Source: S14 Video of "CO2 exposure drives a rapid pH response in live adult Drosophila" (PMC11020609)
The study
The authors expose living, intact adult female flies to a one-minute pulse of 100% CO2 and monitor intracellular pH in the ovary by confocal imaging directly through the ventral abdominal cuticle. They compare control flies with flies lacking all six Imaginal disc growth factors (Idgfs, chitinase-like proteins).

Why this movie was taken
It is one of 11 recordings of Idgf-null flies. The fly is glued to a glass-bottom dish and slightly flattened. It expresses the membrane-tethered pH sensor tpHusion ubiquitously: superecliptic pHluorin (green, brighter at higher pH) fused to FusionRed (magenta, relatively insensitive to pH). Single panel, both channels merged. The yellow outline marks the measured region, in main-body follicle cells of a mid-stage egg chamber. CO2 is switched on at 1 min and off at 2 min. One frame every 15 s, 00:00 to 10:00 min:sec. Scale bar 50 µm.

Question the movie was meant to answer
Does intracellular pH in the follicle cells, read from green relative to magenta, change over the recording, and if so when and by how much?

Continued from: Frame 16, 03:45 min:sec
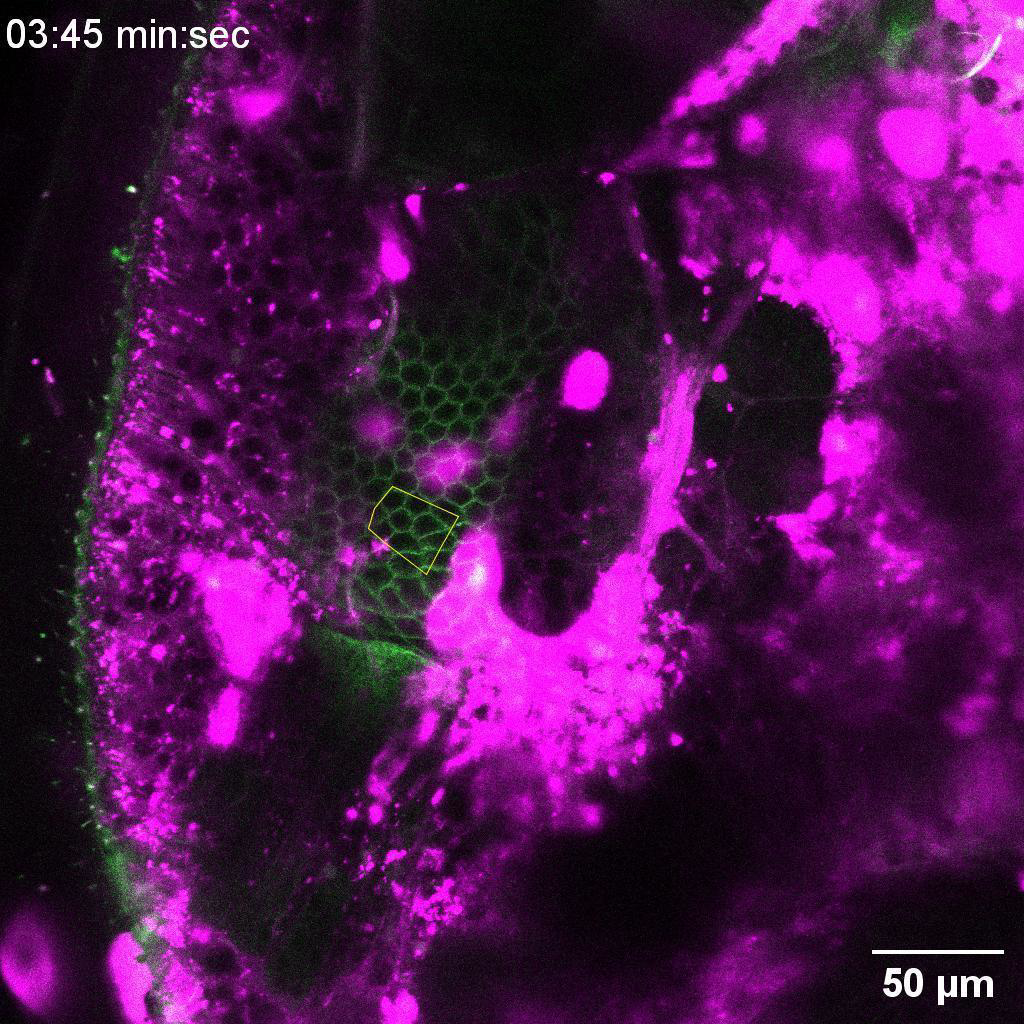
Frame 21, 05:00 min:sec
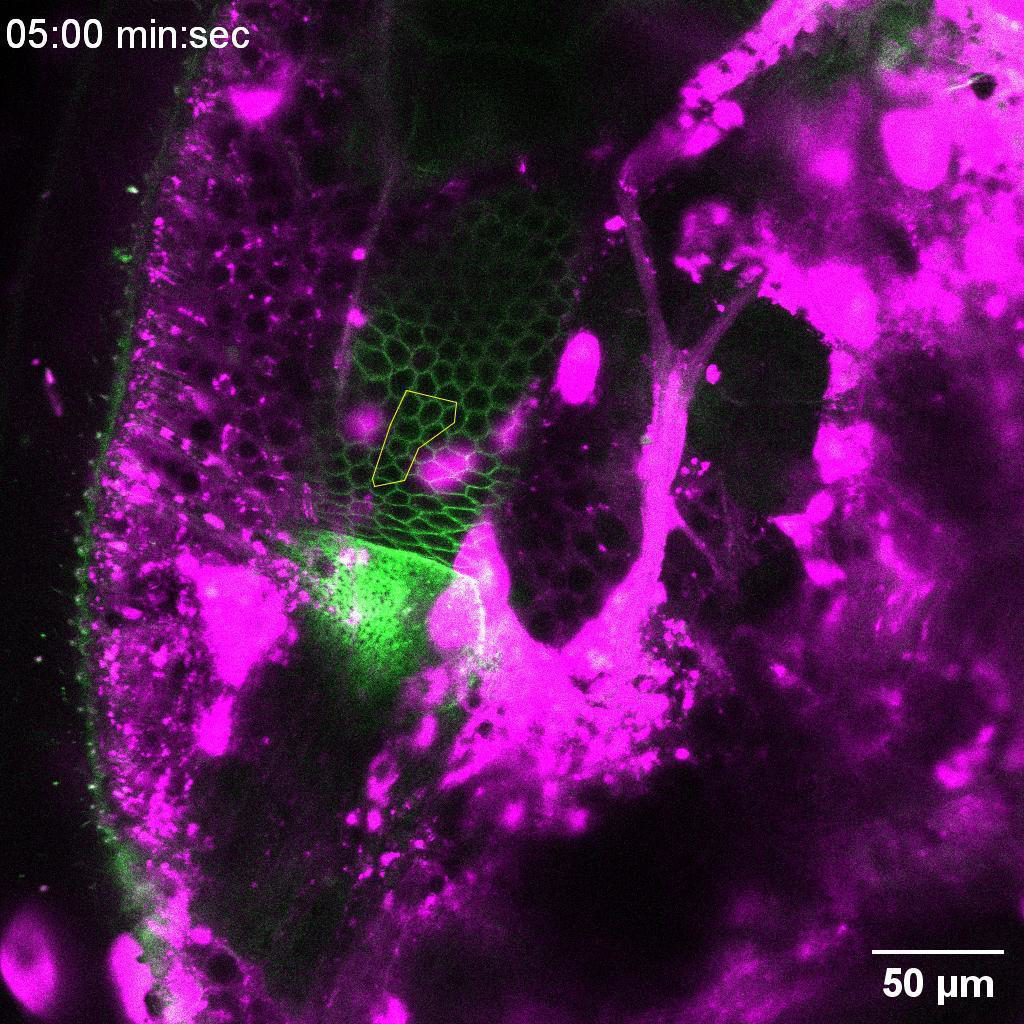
The follicle cells go on recovering until at least 04:45. In the unmoved outline, pHluorin relative to FusionRed climbs from about 1.7 at 03:45 to 2.0 at 04:45 with FusionRed nearly constant, so cytosolic pH is probably still rising almost three minutes after the gas. The rise slows toward the end, as expected if CO2 loss is nearly complete and acid transport is finishing the job. At 05:00 the measured region moves to less distorted cells, whose borders are fainter in both fluorophores but keep a ratio near 2.0, so this is not renewed acidification.

The chamber is also sliding to and fro again: its nurse-cell half advances at 04:00, withdraws by 04:15, then returns and pushes furthest by 05:00. This fits muscle activity resuming after CO2. The nurse-cell rim's ratio changes little after 03:45, so its further brightening comes mostly from position and focus. Follicle cells along the boundary flatten into stacked, continuous rows, and their stronger borders probably reflect membrane crowding.

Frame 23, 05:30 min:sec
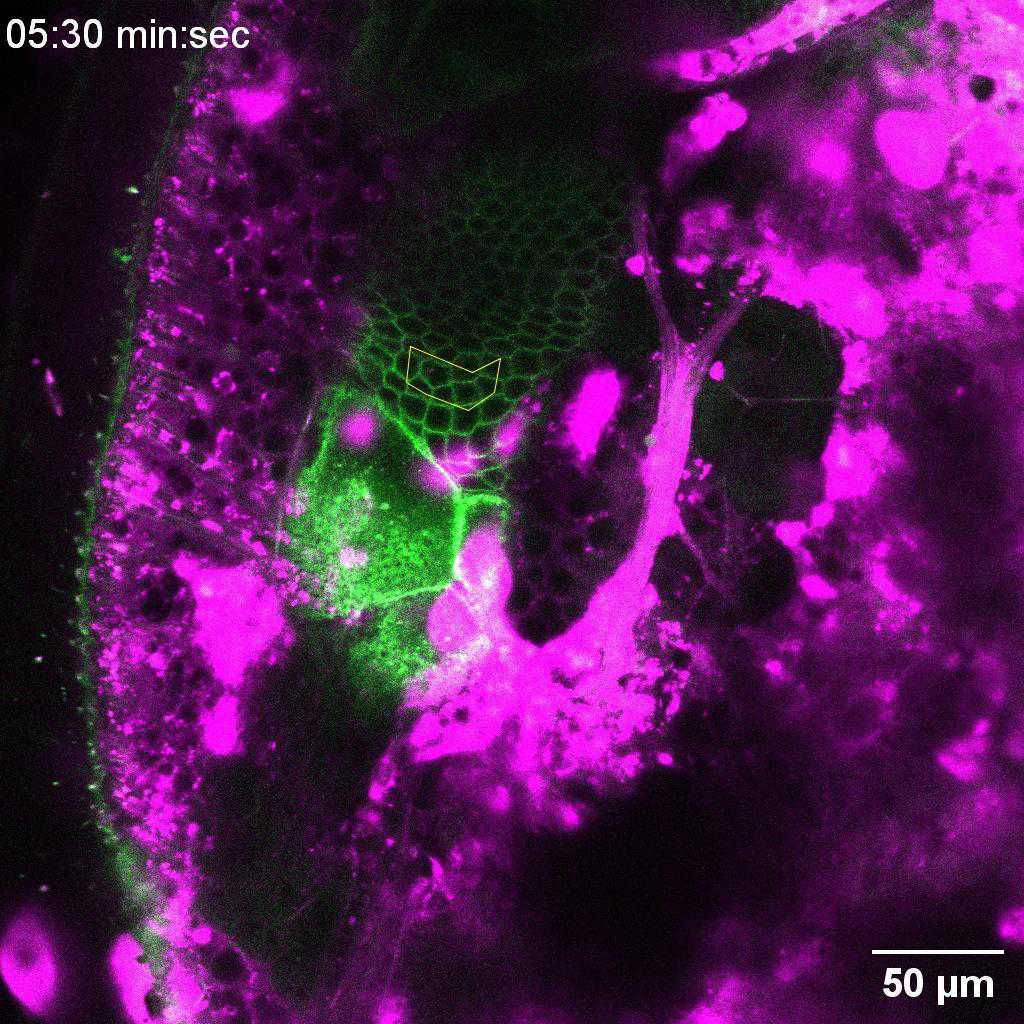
The follicle cells show no clear further pH change. Borders in and around the measured region stay pHluorin-dominated, at 2.2-2.35 times FusionRed through 05:30; the slightly higher values go with a region that again moves to other cells farther from the boundary.

The main event is mechanical. The nurse-cell half advances in each frame, by roughly 40 µm or more in total, into the place of follicle cells that lay stacked along its edge at 05:00. The far end of the sheet shifts more than 15 µm the same way, so the chamber both slides along its axis and is compressed, and it probably also tilts. Follicle cells beside the nurse cells are fairly compact polygons; those farther away look flattened, though motion during scanning can also slant cells.

The nurse-cell region changes from a smooth curve to angular facets meeting at corners, as membranes between individual nurse cells come into focus. Nothing suggests that the nurse cells themselves contract; sheath muscle around the ovariole is the likelier engine. The visible honeycomb stays continuous.

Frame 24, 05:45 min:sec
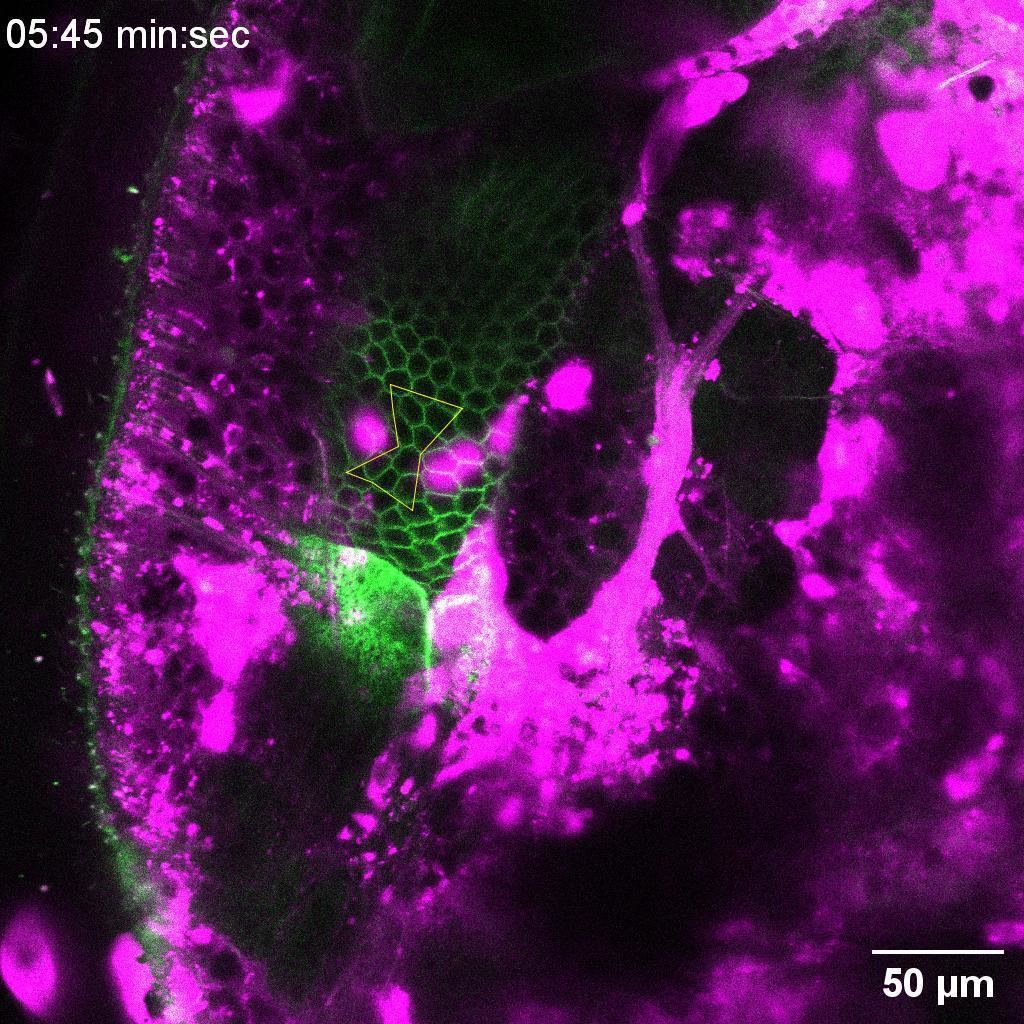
The egg chamber recoils within 15 s as its nurse-cell half slides back. Follicle cells that were out of view reappear as a continuous honeycomb. Those in the middle are compact polygons again, while those beside the retreating boundary are still flattened and stacked. This second rapid rebound supports elastic deformation without tearing. Farther from the boundary, the sheet fades into haze, probably because the chamber also tilts out of focus.

Several rounded FusionRed-rich bodies stay nearly in place while nurse cells and epithelium slide past them. They therefore probably belong to a separate layer, perhaps one attached to the body wall. Follicle borders look paler only where these bodies overlap them, so that is added signal and not local acidification.

Elsewhere, including in the newly placed measured region, the borders remain pHluorin-dominated at about twice FusionRed. Stronger pHluorin near the boundary probably reflects membrane crowding and focus, so cytosolic pH still appears to be on its post-CO2 plateau.

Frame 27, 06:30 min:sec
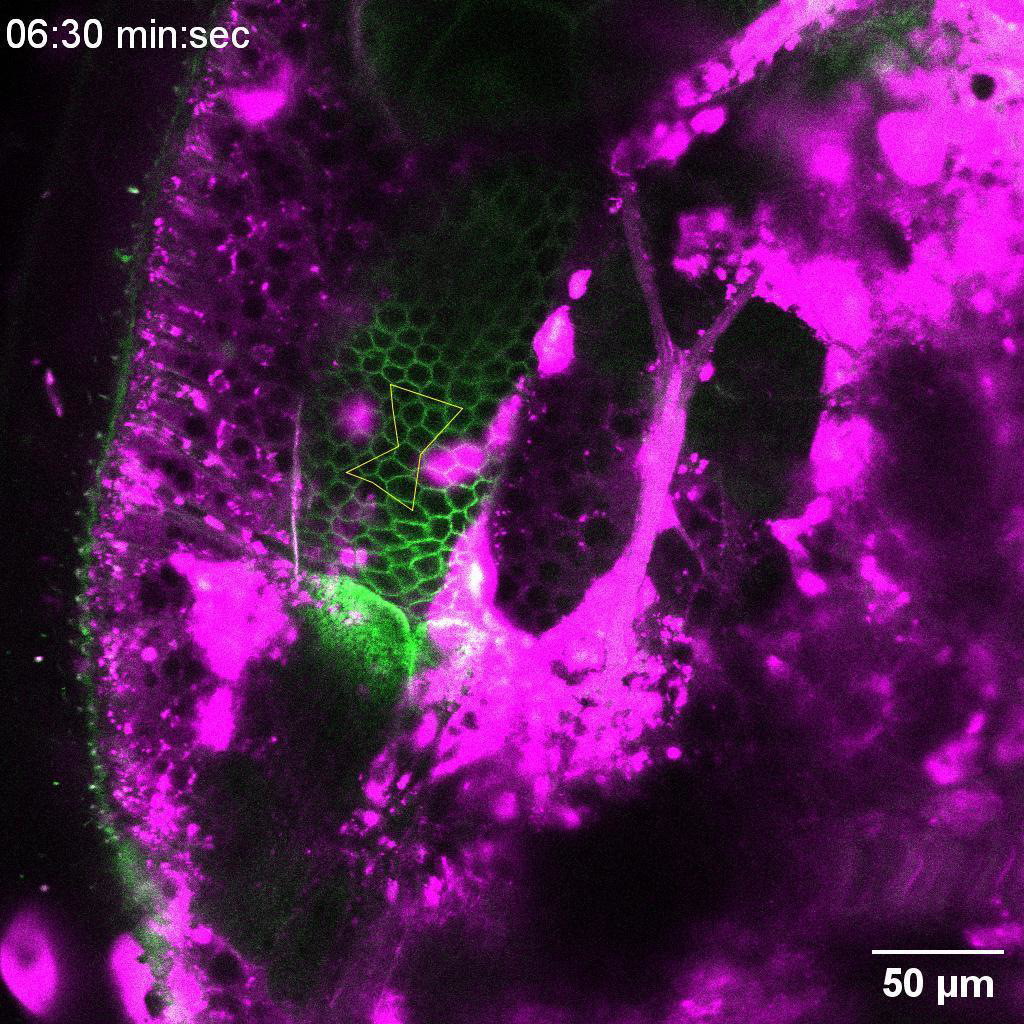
The follicle cells hold their post-CO2 pH while the compression on them eases. Borders inside and around the measured region stay at about 2.1 times FusionRed from 05:45 to 06:30, with no renewed acidification, so acid production, buffering and transport are probably balanced. The chamber now lies much as it did before the pulse, yet the same parts of the sheet show a ratio roughly 20-40% higher than at 00:00-00:30. That suggests a modest alkaline overshoot, as expected if cells gained bicarbonate during the load, although tilt and nearby FusionRed-rich tissue could contribute.

The nurse-cell half retreats further, mostly between 06:00 and 06:15, and its angular edge rounds into a smooth dome. More rows of follicle cells appear beside it. Some remain wide and flattened, so the sheet is still loaded or curves away there. Far from the boundary, the hazy sheet resolves into faint polygons, supporting the idea that the chamber had tilted out of focus.

A FusionRed-rich body beside the sheet shifts about 20 µm and elongates, while those over the measured sheet barely move. My earlier grouping of these bodies into one separate layer was therefore too simple: this one probably moves with the ovary or in the fluid around it.

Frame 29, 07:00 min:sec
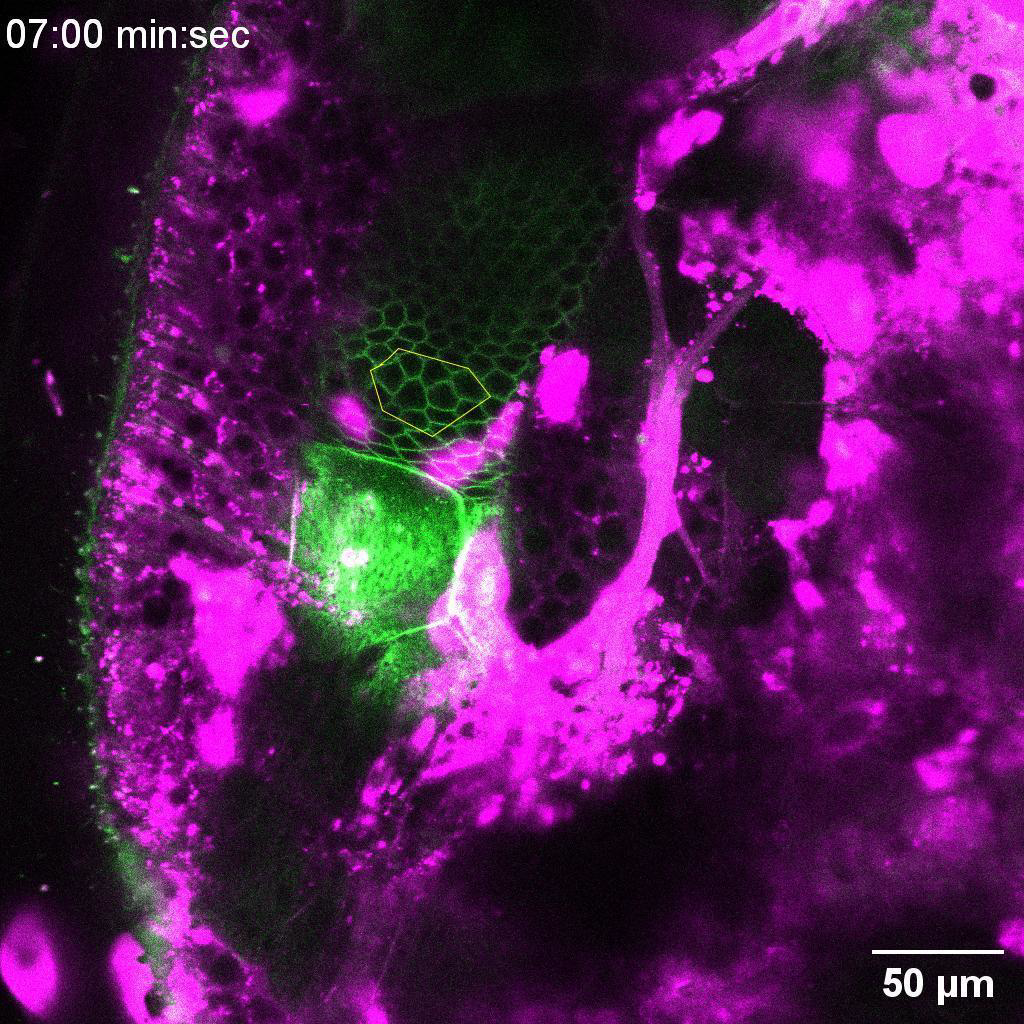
The egg chamber is pushed forward again, in another bout of what is probably sheath muscle contraction. It barely moves until 06:45; then the nurse-cell half advances roughly 35-40 µm within 15 s, and the far end of the follicle sheet shifts about 10 µm the same way. The smooth dome again becomes angular facets meeting at corners. The same shape at each strong push fits the same nurse cells and their shared membranes coming back into the focal plane.

The advance hides many follicle cells and squeezes those along the boundary into thin, continuous rows, while cells a few rows away remain compact polygons. The compression is therefore concentrated at the nurse-cell boundary, and the epithelium still shows no tears. The FusionRed-rich body beside the sheet shifts nearly 20 µm the opposite way, so displaced fluid or tissue may carry it; those over the sheet stay nearly in place but deform.

Cytosolic pH shows no convincing change. The measured region moves to other follicle cells, whose borders remain pHluorin-dominated with little FusionRed, as expected for the post-CO2 plateau.

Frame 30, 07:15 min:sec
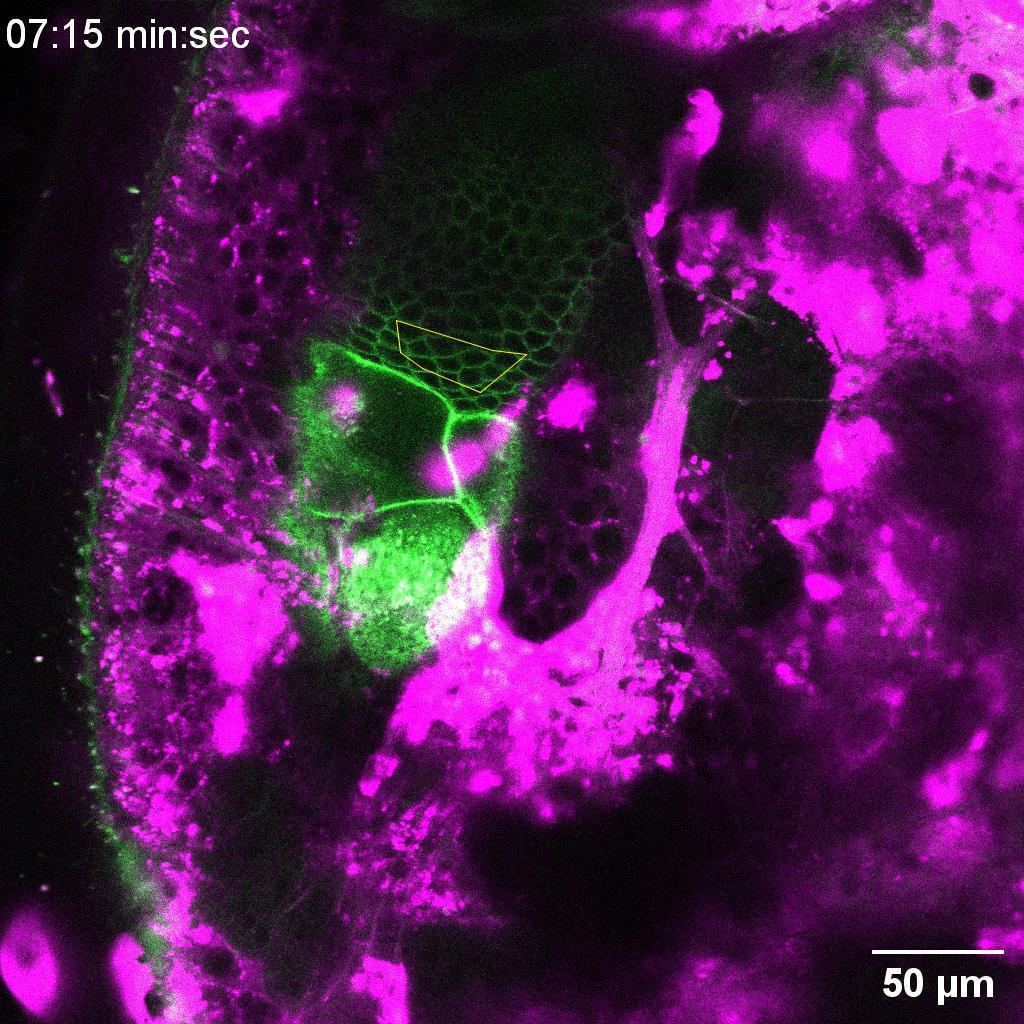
The nurse-cell half drives 30-40 µm farther within 15 s, continuing the push that began before 07:00. Its corners and internal borders advance together, and the far end of the follicle sheet shifts about 20 µm the same way, so the whole chamber is being displaced, probably by contraction of the muscle sheath. More of the interior is now in view: darker compartments tens of micrometres wide share sensor-lined borders that meet at three-way corners. This is how nurse cells pack, each a giant germline cell with its membrane pressed against its neighbours.

The follicle cells ahead of the boundary are covered or flattened along it. Farther away, the honeycomb stays continuous and shows clearer polygons, again fitting elastic deformation plus tilt. The FusionRed-rich bodies that overlay the sheet stay nearly in place and now overlie the nurse cells, which supports a separate layer.

The measured region is placed on other, flattened cells. Their borders are fainter in both fluorophores but keep the same ratio, so focus and movement explain this better than acidification.

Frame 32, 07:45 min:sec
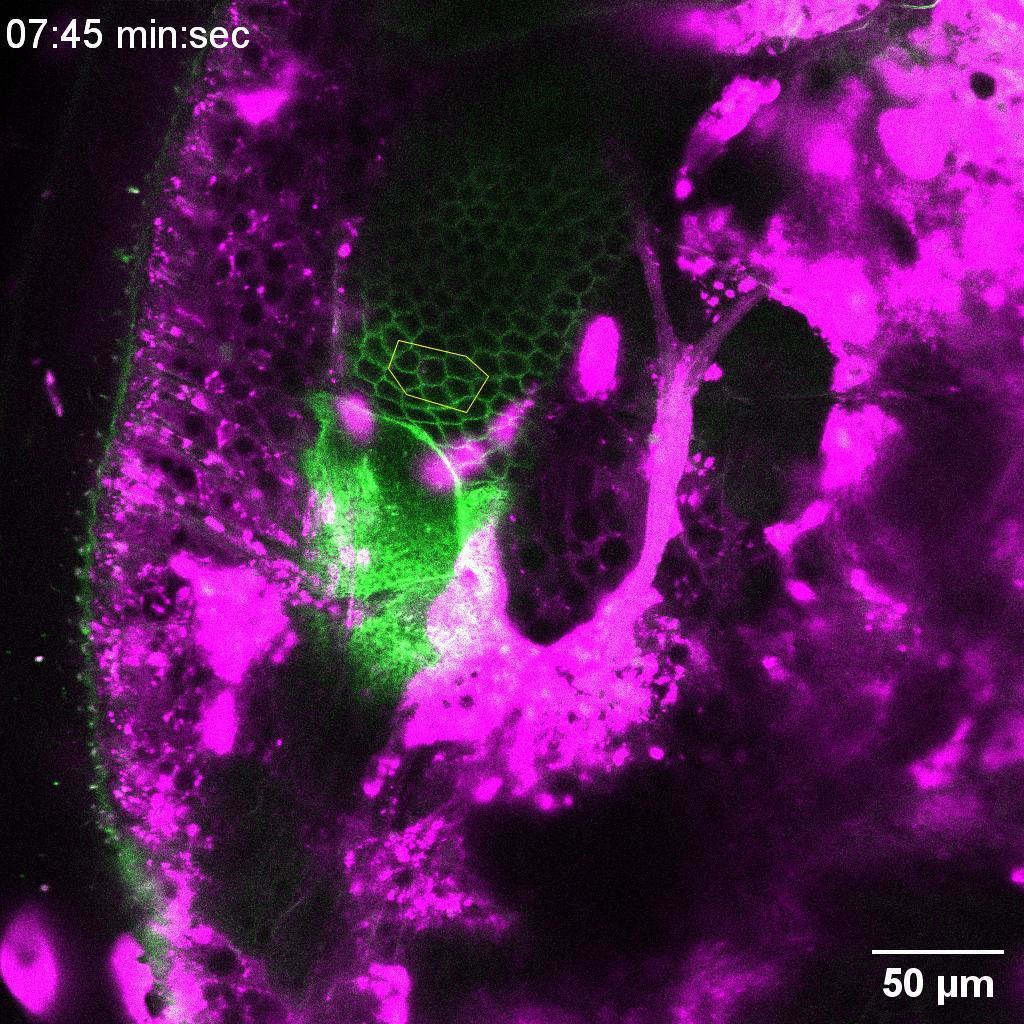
The compression eases as the nurse-cell half withdraws, and the follicle epithelium springs back again. The release is uneven: by 07:30 an inner nurse-cell junction has drawn back about 10 µm while the leading corner barely moves and the sheet's far end still creeps forward; then the whole chamber slides back by 07:45 and the front rounds into a dome. Covered follicle cells reappear as a continuous honeycomb, compact a few rows from the boundary and still flattened beside it.

The smaller compartment and three-way corners give way to a mottled, finely streaked surface. The nurse cells are probably shifting in depth, so that the focal plane leaves their interiors and grazes their outer membranes and the thin squamous cells that cover them. The FusionRed-rich body beside the sheet moves about 20 µm by 07:30, ahead of the main retreat, so simple displacement by the chamber cannot fully explain its motion.

The measured region moves to less distorted cells, whose clearer borders remain pHluorin-dominated with little FusionRed. That supports focus and movement as the cause of the earlier fainter signal, with cytosolic pH still on its plateau.

